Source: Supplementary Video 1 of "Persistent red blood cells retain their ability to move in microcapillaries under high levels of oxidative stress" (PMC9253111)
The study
The authors expose red blood cells from healthy volunteers to different doses of the oxidant tert-butyl hydroperoxide, pass them through narrow channels that mimic capillaries, and measure each cell's transit velocity, alongside tests of cell shape, stiffness and viability.

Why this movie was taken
It is the untreated control, labelled as representative; a companion video shows cells given 1.5 mM oxidant. It is brightfield with no fluorescent marker, a single panel showing one of the device's 16 PDMS microchannels. The microchannel is 200 µm long, about 2.5 µm wide and 8 µm high; alignment chambers guide cells into it, and wider channels lie before and after. Dilute cells in HEPES buffer are driven by constant hydrostatic pressure. Recording was at 400 frames/s or more with a 20× objective; the playback rate is not stated, many frames in the file are duplicates, and there is no clock or scale bar.

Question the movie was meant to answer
How do untreated red blood cells enter, travel along and leave a channel of capillary size, and how long does each take?

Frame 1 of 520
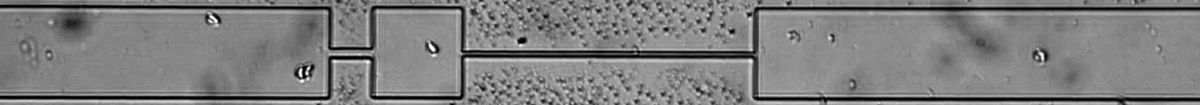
Human red blood cells, suspended in buffer, are about to be squeezed one at a time through a passage narrower than they are. A healthy cell is normally a biconcave disc about 8 µm across with no nucleus, essentially a bag of haemoglobin solution. Its surplus membrane lets it fold without stretching, while the spectrin skeleton under the bilayer supplies the elastic recoil. In the body, this lets it pass through capillaries thinner than itself and deliver oxygen. Here hydrostatic pressure does the work, since the cell has no motor, so transit speed should reflect how easily membrane, skeleton and cytoplasm deform, along with wall friction and cell volume. Oxidants can cross-link haemoglobin and skeletal proteins, and these untreated cells set the baseline for that comparison.

At this moment one cell sits in the alignment chamber, close to the mouth of the 2.5 µm channel, and no cell can be clearly made out inside it. Its narrow, tilted profile probably means the disc is seen partly edge-on, not that it is already deformed. Other cells lie in the wide channels on both sides, some possibly stuck to the walls. Flow probably runs from the chamber into the microchannel, but a single frame cannot show movement.

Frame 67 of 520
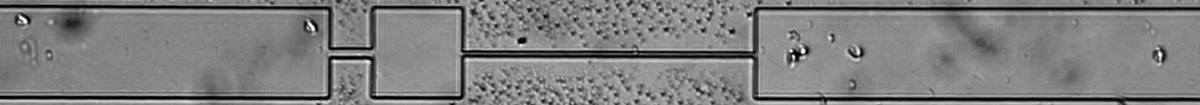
Pressure-driven flow carries untreated cells through the microchannel without stalling, which confirms the direction of flow guessed earlier. Inside, each cell is a faint moving streak. The cell waiting in the chamber enters at frame 8 and emerges at about 19. Upstream, two touching cells are pulled apart in the connecting passage (frames 9–15), meet again in the chamber, then enter the microchannel singly at about 41 and 45. They travel about 75 µm apart at some 19 µm per frame, emerge at 52 and 56 and touch again. Any bond was therefore too weak to hold them; a four-frame gap shrinks to about 5 µm, less than a cell diameter, once drift slows to 1.2 µm per frame.

Each crosses in about 11 frames. If these are consecutive camera frames at 400/s, that is about 28 ms or 7 mm/s, within the 6–10 mm/s reported for a sister device (PMC8700079).

Cells leave drawn out and are compact one or two frames later. Passive relaxation takes 100–300 ms (PMC7303906), so the decelerating flow probably presses the rear up to the front before the spectrin skeleton can do much.

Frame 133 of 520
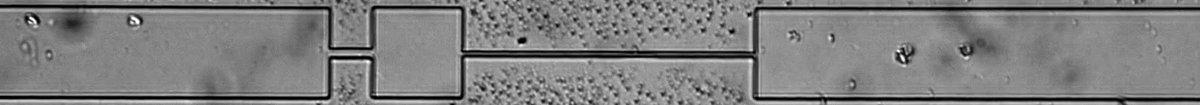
Flow delivers the next untreated cell to the microchannel. The cell bends around the corner of the connecting passage at frame 80, is through by about 84, then drifts across the alignment chamber, changing its tilt, until it slants into the mouth at frame 127. By frame 133 it is a faint streak about 60% of the way along the microchannel, still advancing some 20 µm per frame. Approach takes far longer than entry, and the cell shows no sign of lodging at the mouth.

Downstream, the pair travels about 74 µm, nearly as far as the 76 µm of the single cell ahead, and keeps roughly the same oblique arrangement. Shared smooth flow is enough to keep such neighbours together, since these two were well apart inside the microchannel. The single cell is still changing: its slanted, crescent-like profile opens into a dimpled disc by about frames 89–104, long after it became compact. Slow relaxation of the membrane skeleton would fit, although a turning disc could look the same. Several small bodies stay fixed as the flow passes, supporting the earlier guess that some are stuck.

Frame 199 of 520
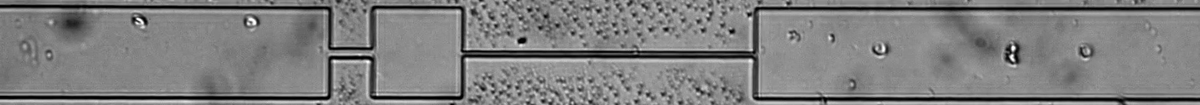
The untreated cell in the microchannel at frame 133 leaves it at about frame 137, some 10 frames after entering, with no sign of lodging. It is compact by 139 and about 20 µm past the exit by 144, as the flow slows around it. Its shape is not yet settled: a smooth, bright-centred body at first, it widens slightly along the flow and opens into a dimpled, cup-like outline by about frame 178. At 400 frames/s those 40 frames would be about 100 ms, close to the relaxation time of a red cell membrane (PMC7303906), so the skeleton may be restoring the disc only now; turning of the cell is the alternative.

Downstream, the lone cell ahead gains on the pair, travelling about 82 µm against 74 µm. The pair's slower drift probably reflects its larger size or a position nearer a wall, rather than stiffness. The pair turns from oblique to nearly crosswise to the flow while its cells stay in contact in projection; slow, shared flow could do this without a bond.

Upstream, two more cells drift about 74–80 µm toward the connecting passage, leaving the microchannel empty.

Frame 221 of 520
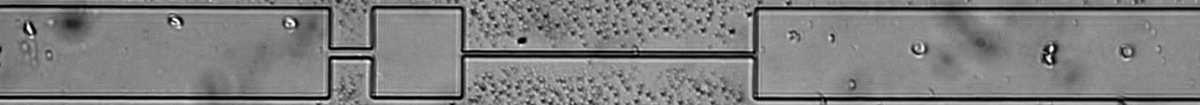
Untreated red cells are being carried passively between two squeezes, and no cell enters or leaves the microchannel, which stays empty. The two upstream cells advance about 25-27 µm, and the leader is now roughly 25-30 µm short of the connecting passage. A third, narrow, tilted cell joins them from upstream by frame 203, probably a disc seen partly edge-on.

The cells that have already passed through move 26-28 µm, about as fast as those still waiting, and the rate per frame matches earlier intervals. Drift in the wide channels therefore reports steady pressure-driven flow rather than cell deformability, so stiffness should matter mainly within the narrow channel.

Downstream, the pair stays nearly crosswise and in contact, its earlier turning no longer evident, while the lone cell ahead still gains slightly. Gentle, fairly uniform shear probably leaves the cells little reason to tumble or part. Their contact now says little about adhesion, because the faster flow of the narrow passages separated the same two cells.

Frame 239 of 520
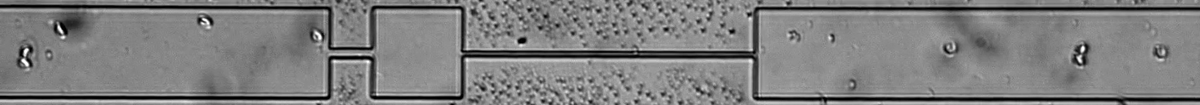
Converging flow now steers the leading untreated cell toward its first constriction. Over 18 file frames the cell advances about 19 µm and shifts roughly 9 µm toward the channel midline, most steeply in the last few frames. This fits streamlines bending into the connecting passage near the end wall, where forward flow slows to one side of the opening, and needs no active steering. The cell has not yet entered, and the chamber and microchannel stay empty.

The cells behind it drift about 20–21 µm without such a shift. A two-lobed body, probably another touching pair, comes in from upstream by frame 224. Because it is already paired before any squeeze, the microchannel is not needed to bring cells together; weak adhesion in suspension or a chance meeting in the feed channel are possible causes.

Downstream, the earlier pair moves about 21 µm with its contact and orientation essentially unchanged, while the lone cell ahead covers about 23 µm.

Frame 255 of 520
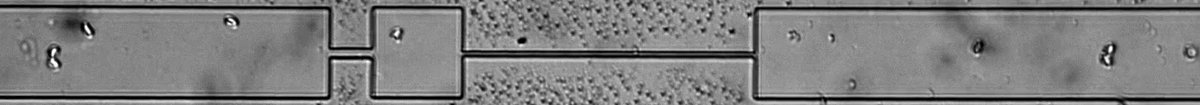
The leading untreated cell deforms through the short connecting passage and becomes compact in the alignment chamber. Still at the opening at frame 242, it is bent around the corner and drawn out by frame 244 and emerging as a bent, tapered body by frame 247. It covers about 40 µm in those five file frames, against 6–7 µm for cells in the wide channels, because the flow accelerates in the narrow section. Motion blur may exaggerate the stretch.

By frame 250 the cell is short but angular, and it is still uneven at 255. Three frames are probably too few for membrane relaxation, which takes 100–300 ms without flow (PMC7303906), so the slowing flow likely does much of this shortening by bringing the rear up to the front; spectrin recoil and turning may add to it. The cell spreads back toward the side of the midline it came from, as expected if it follows orderly, laminar streamlines.

The microchannel stays empty, with this cell about 45 µm short of it. Elsewhere cells drift about 18–21 µm, and the downstream pair keeps its contact and orientation.

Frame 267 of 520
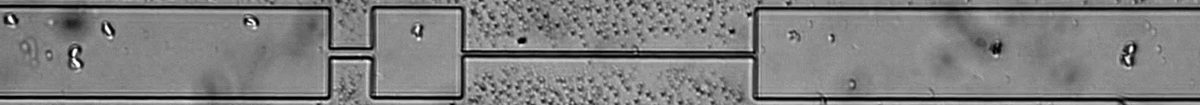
The chamber cell is now simply carried by the flow between two squeezes. It advances about 14 µm, matching the 13–15 µm covered by cells upstream and the pair downstream. This is expected because the chamber is as wide as the feed channel, so the same flow moves at a similar speed.

The cell drifts about 2 µm farther from the midline early on, then holds its line, so streamlines have probably finished spreading after the connecting passage. It remains about 30 µm short of the still empty microchannel. Its uneven, tapered outline barely changes over 12 frames. At 400 frames/s that is only about 30 ms, shorter than membrane relaxation usually takes, so a tilted disc, a lasting fold and slow recovery all remain possible.

Another cell arrives from upstream by frame 257, and the cell ahead of the downstream pair leaves view. The pair's contact and near-crosswise orientation are unchanged, as expected where neighbouring cells ride in slow flow of nearly uniform speed.

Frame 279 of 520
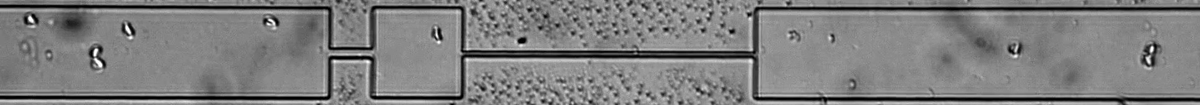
Flow begins to gather the untreated cell in the chamber toward the microchannel, before the channel itself has deformed it. The cell advances about 13 µm at a steady rate, holding its line until about frame 273, then shifts roughly 2 µm toward the midline and ends about 20 µm short of the mouth. As at the connecting passage, streamlines bending into the narrow opening explain this. The cell's profile becomes slightly narrower and more slanted, probably because the disc is turning in the converging flow. That modestly favours tilt over a lasting fold as the reason for its uneven outline.

The microchannel still appears empty, and cells elsewhere drift 13–15 µm. Downstream, the pair begins to overlap a stationary body in projection at frame 279, without yet slowing, turning or separating. The body is probably stuck at another depth, though contact cannot be ruled out. Upstream, the next cell is about 40 µm from the connecting passage.

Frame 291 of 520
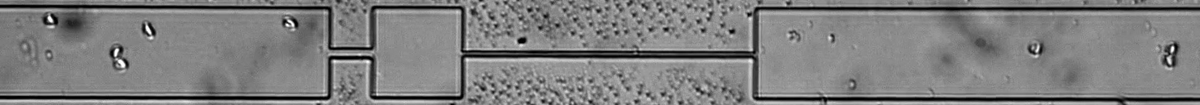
Converging flow draws the untreated cell out of the alignment chamber and into the microchannel. The cell's forward drift stays fairly even at first, but its shift toward the midline grows from about 1 µm to nearly 3 µm per two file frames by frame 287, when it is a slanted, slender body about 9 µm from the mouth. At frame 289 it is a streak spanning the mouth, and by 291 it is about a quarter of the way along the microchannel, advancing more than 20 µm per frame. Capture within about two frames, with no pause, suggests the membrane and skeleton fold readily under this pressure, although the folded shape itself is not resolved.

Downstream, the joined pair moves about 14 µm past the stationary body, which reappears behind it unmoved. The pair neither slows nor turns, strengthening the view that they lie at different depths. Upstream, the other pair begins to tip, its lower cell moving ahead. The next upstream cell is about 27 µm short of the connecting passage.

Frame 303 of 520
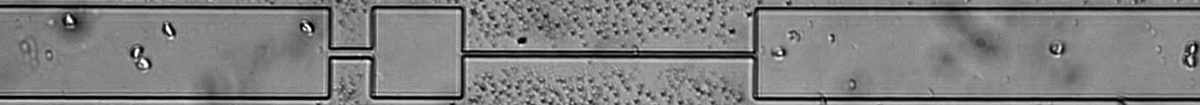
The untreated cell passes through the microchannel with no sign of lodging. It enters at about frame 289 and begins to emerge at 298–299, so it crosses the 200 µm in roughly 10 file frames, similar to the earlier cells. At about 20 µm per frame it moves some 17 times faster than drift in the wide channels, broadly what the smaller cross-section would demand.

At frame 299 the cell is a faint body drawn out along the flow; by 301 it is compact. Within those two frames its front has slowed while its rear is still arriving, so the decelerating flow probably shortens the cell, with spectrin recoil helping; motion blur may exaggerate the stretch. It slows as the flow spreads, covering about 5–6 µm and then 4 µm per two file frames, still above wide-channel drift.

Upstream, the next cell, about 16 µm from the connecting passage, starts bending toward the midline. The upstream pair turns oblique to the flow and its centres begin to spread. The downstream pair is still in contact as it reaches the edge of view.

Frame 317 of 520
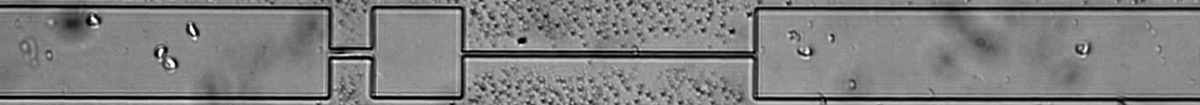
Converging flow pulls the next untreated cell from its off-centre path into the connecting passage, where it deforms. Up to frame 315 the cell advances only about 11 µm but shifts about as far toward the midline, most steeply at the end, narrowing as it reaches the corner of the opening. By frame 317 it is a thin streak along the passage. Folding of its slack membrane probably allows much of this within about two file frames, though motion blur makes its true length unreadable. The previous cell to enter here was drawn out as abruptly, so the response repeats between cells.

The cell just released from the microchannel slows to wide-channel drift, about 18 µm against 16–18 µm for the others. It stays compact, but its profile lengthens slightly along the flow, so its shape is still settling.

The downstream pair leaves view by frame 315, in contact since it emerged. Slow shared flow suffices for this, since faster flow had parted the same cells. The upstream pair is coming apart: its front cell moves ahead and their centres spread from about 9.5 to 10.5 µm. The microchannel is empty.

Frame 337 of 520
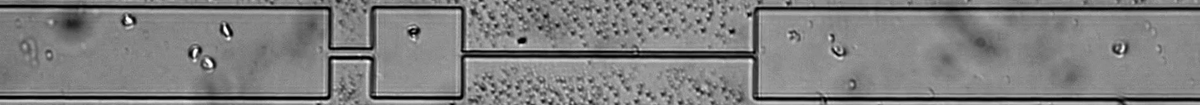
The untreated cell leaves the connecting passage and becomes compact within a few file frames. At frame 320 it is still slanted, with a tapered rear at the passage corner; by 324 it is short and angular around its centre, and only subtle rounding follows. Slowing, spreading flow probably does much of this so quickly, with recoil of the spectrin skeleton and turning of the disc as further contributions.

Diverging flow meanwhile carries the cell about 10 µm or slightly more from the midline side of the passage back toward its own side, mostly before frame 327 and none after 334, so streamlines have finished spreading. The cell then drifts at wide-channel speed and ends roughly 33 µm short of the microchannel, which is empty.

Elsewhere cells advance 22–26 µm. The upstream pair keeps loosening: its centres spread to about 12 µm, its front cell moves farther ahead, and a sliver of buffer is starting to show between the cells. Any bond there must be weak. The most recently released cell keeps its pace as it draws level with a stationary body, showing no sign of being caught.

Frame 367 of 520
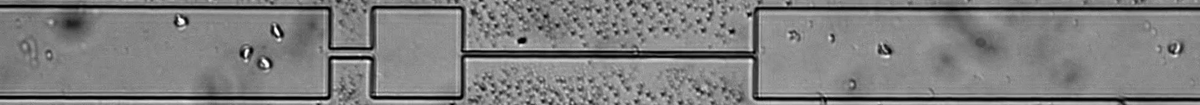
Converging flow carries the chamber's untreated cell to the microchannel mouth and into it. The cell moves about 6 µm toward the midline by frame 357, mostly after frame 347, when it is about 10 µm from the mouth. It enters at about 361, showing no sign of lodging, and by 367 is roughly two-thirds of the way along, a faint streak advancing about 20 µm per frame.

Upstream, the two formerly touching cells are now clearly separate: their centres spread from roughly 12 to 15 µm apart as the gap between them widens steadily. Gentle flow alone parts them, which argues against firm adhesion. The leading cell drifts faster, about 37 µm against 35 µm or less, probably because it occupies a faster layer of flow, at another depth or nearer the midline.

The most recently released cell clears the stationary body without being caught, covering about 32 µm against 34–39 µm for the others in the wide channels.

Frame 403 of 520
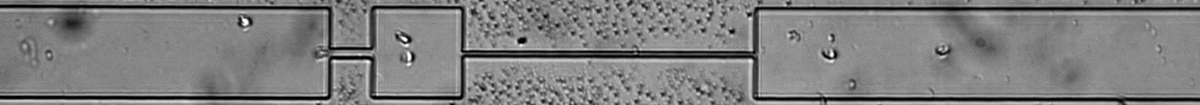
Converging flow brings untreated cells from different lanes into the connecting passage together, and their membranes accommodate it without jamming. At frame 391 the slanted cell is bent around the passage corner while the front cell of the former pair reaches the opening; by 392–395 both are drawn out inside, in a passage only about 6 µm wide, overlapping along its length. They emerge almost side by side at 396. By 397 both sit compact in the chamber, nearly touching, but by 403 diverging flow has parted them from about 8 to 14 µm, each toward its original side. Brief proximity therefore needs no adhesion.

The former pair's cells keep separating, to about 20 µm or slightly more at frame 391, and the rear one is only now being drawn in.

The cell in the microchannel emerges at about 371, some 10 frames after entering, and is compact by 373. It slows to wide-channel drift by about 385, so it did not lodge.

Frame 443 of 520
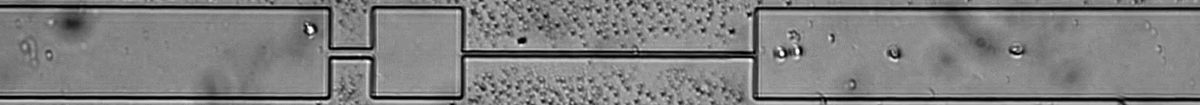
Three untreated cells enter the microchannel in quick succession without blocking it. Converging flow lines them up by position: the lead cell enters at about frame 420, the slanted one at 427 and the last at 433. The last cell, nearer the midline, gains slightly on the slanted cell, as expected for laminar lanes of different speed. Two cells share the microchannel twice, at about 428–430 and 434–437, some 130 µm apart. Each still crosses in about 11 frames, against about 10 for cells travelling alone. This small slowing would fit added resistance at constant pressure, but too few cells passed to be sure.

The first cell out appears at about 431 and the second at 438, each compact one or two frames later. They end only about 11 µm apart by 443, although they were far apart inside, because a fixed interval in time becomes a short distance once the flow slows. Close neighbours after a squeeze therefore need no adhesion, as the first pair already showed. At frame 443 the third cell is just reaching the exit.

Upstream, the next cell begins bending toward the connecting passage, about 13 µm away.

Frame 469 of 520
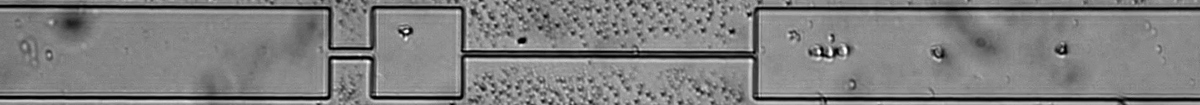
The third untreated cell leaves the microchannel at about frame 444, some 11 frames after entering, and lies compact about 15 µm past the exit by frame 447. Following other cells closely therefore caused little or no delay.

Behind the first two cells it completes a train that bunches as the flow slows. The front gap settles from about 10 to 9.5 µm and the rear gap from about 11 to 9 µm, mostly by frame 454, until the outlines touch in projection. The intervals of six to seven frames between these cells, multiplied by a drift of 1.2 µm per frame, predict a spacing of about 8 µm, so flow alone explains most of the bunching. The train then drifts as fast as the cells ahead, about 20 µm in 17 file frames. The cells look narrow along the flow at first, so they may be tilted or not yet fully opened discs; true rouleaux normally need bridging molecules such as plasma fibrinogen, absent from this buffer.

Upstream, the next cell bends through the connecting passage between frames 452 and 456, is compact by 460 and spreads about 5–6 µm farther toward its original side. The microchannel is empty.

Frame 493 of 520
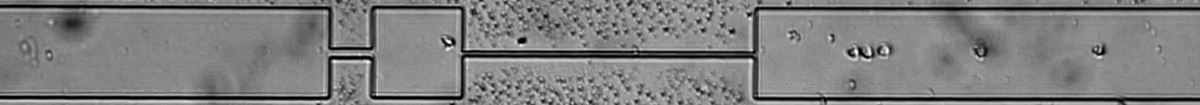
The train of three untreated cells is loosening, which argues against firm adhesion. The front cell draws about 1–2 µm ahead and a narrow strip of clear buffer opens behind it, while the rear two still touch in projection. The front cell also looks rounder, its bright stripe opening into a ring some 50–60 frames after exit, as in earlier cells. Slow relaxation of the membrane skeleton toward the disc would fit this repeated timing, although turning is also possible; either weakens the idea of cells stacked face to face. Bunching by decelerating flow, followed by slow spreading in layers of slightly different speed, explains the train without any bond. All three cells drift about 26–27 µm.

In the chamber, the next cell covers about 29 µm, close to the 26–29 µm of the cells farther downstream. It holds its lane until about frame 481, then bends roughly 7 µm toward the midline and slants, ending some 10 µm from the mouth, the same converging-flow approach seen before. The microchannel is empty, and no moving cell follows upstream.

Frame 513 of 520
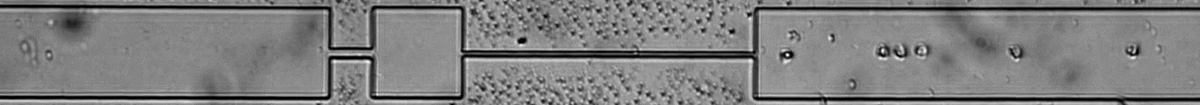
The last visible untreated cell completes the passage as quickly as those before it. Converging flow pulls the cell into the microchannel mouth at frame 496. It crosses alone as a faint streak at about 21 µm per frame, among the fastest here, and by 506 is emerging as a narrow body drawn out along the flow, so it took roughly 10 file frames with no lodging. By 507–508 it is already compact, and by 510 it lies about 16 µm past the exit with a bright centre. Shortening this fast probably owes more to the slowing flow than to recoil of the membrane skeleton, though motion blur may exaggerate the stretch. The cell meanwhile slows toward wide-channel drift.

Ahead, the rear two cells of the train now part too, their centres spreading from about 10 to 12 µm until clear buffer shows between them. The rear cell looks rounder, because it is either turning or still opening. This strengthens the case for hydrodynamic bunching over adhesion or stacking. Upstream, only stationary bodies remain.

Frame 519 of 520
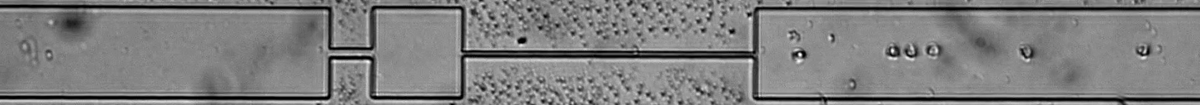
The last untreated red cell is now simply carried by the flow. It advances about 8–9 µm in six file frames, against about 7 µm for the cells ahead, so it has slowed almost to wide-channel drift about 30 µm past the exit. It is compact with a bright centre, the look earlier cells had at this stage before opening into dimpled or cup-like outlines some 40–70 frames after exit; its own slower change would fall after the movie ends. It passes beside a stationary body without being caught, and the former train keeps its gaps.

With no moving cells upstream, the baseline is complete: in this movie, cells enter within a few file frames, cross in about 9–11, and become compact within one or two more, with none lodging. This fits slack membrane that folds easily over an elastic skeleton, with flow probably driving the first shortening. The movie measures neither stiffness nor true milliseconds, and the effect of oxidant needs the treated cells.

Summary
Pressure-driven flow carries flexible red cells through a passage narrower than they are. Drifting passively, each bends around the connecting-passage corner (frames 244–247, 317, 391), becomes compact in the chamber, then is drawn into the 2.5 µm microchannel by converging flow. Ten cells passed, entering at about frames 8, 41, 45, 127, 289, 361, 420, 427, 433 and 496. None lodged.

Inside, cells are faint streaks moving about 19–21 µm per frame, some 17 times faster than wide-channel drift. All ten crossed in about 9–11 frames. They emerged drawn out (299, 506) and became compact within one or two frames, probably too fast for passive relaxation (100–300 ms, PMC7303906); slowing flow likely presses them short. A slower change, from a bright-centred body to a dimpled or cup-like one, followed over about 40–70 frames and may be the skeletal recovery, or turning. Cells that touched before or after the squeeze ran 75–130 µm apart inside, so bunching needed no adhesion.

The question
Largely answered in file frames. Entry: cells approach slowly, slant toward the mouth and slip in within about two frames without pausing (127, 289, 361, 496). Travel: about 10 frames when alone (127–137, 289–299, 361–371, 496–506) and about 11 when another cell shared the channel (41–56, 420–444). The first cell, alone in the microchannel while two others crossed the connecting passage, also took about 11. Exit: elongated for about one frame, then compact and slowing to drift over 10–15 frames. Frames here step evenly and none repeats; if they are consecutive camera frames at 400/s, crossing takes about 25 ms (8 mm/s), within the 6–10 mm/s reported for a sister device (PMC8700079). Without a clock this stays conditional. Folded shape inside is not resolved, and ten cells from one channel cannot describe a population or show oxidant effects.

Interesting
1. The microchannel seems to erase a cell's lateral position, whereas the connecting passage largely preserves it. Cells return toward their original side in the chamber, up to 15 µm off the midline (255, 337, 403), yet lie within about 3 µm of it after the microchannel. Near-complete confinement probably centres them. Moderately sure; test by tracking positions across channel widths and cell stiffnesses.

2. Spacing after exit is set by time, not by bonds. The first pair entered four frames apart, travelled 75 µm apart, then touched again, because four frames of slow drift is only about 5 µm; the train, six to seven frames apart, settled near 9 µm. Fairly sure for this movie; test by varying cell concentration and by adding or removing plasma proteins.

3. Cells sharing the microchannel moved about 8% slower than the four that travelled with both constrictions otherwise clear. At constant pressure each cell may add a little resistance, so stiff cells could slow followers. In the companion oxidant video, one cell does lodge at the mouth for about 260 file frames, and the two cells that pass it cross at roughly 60% of the speed of later ones. Low confidence, as few cells are compared and other material sits at that mouth; test by measuring transit against spacing, at known frame rate, in untreated and oxidised mixtures.

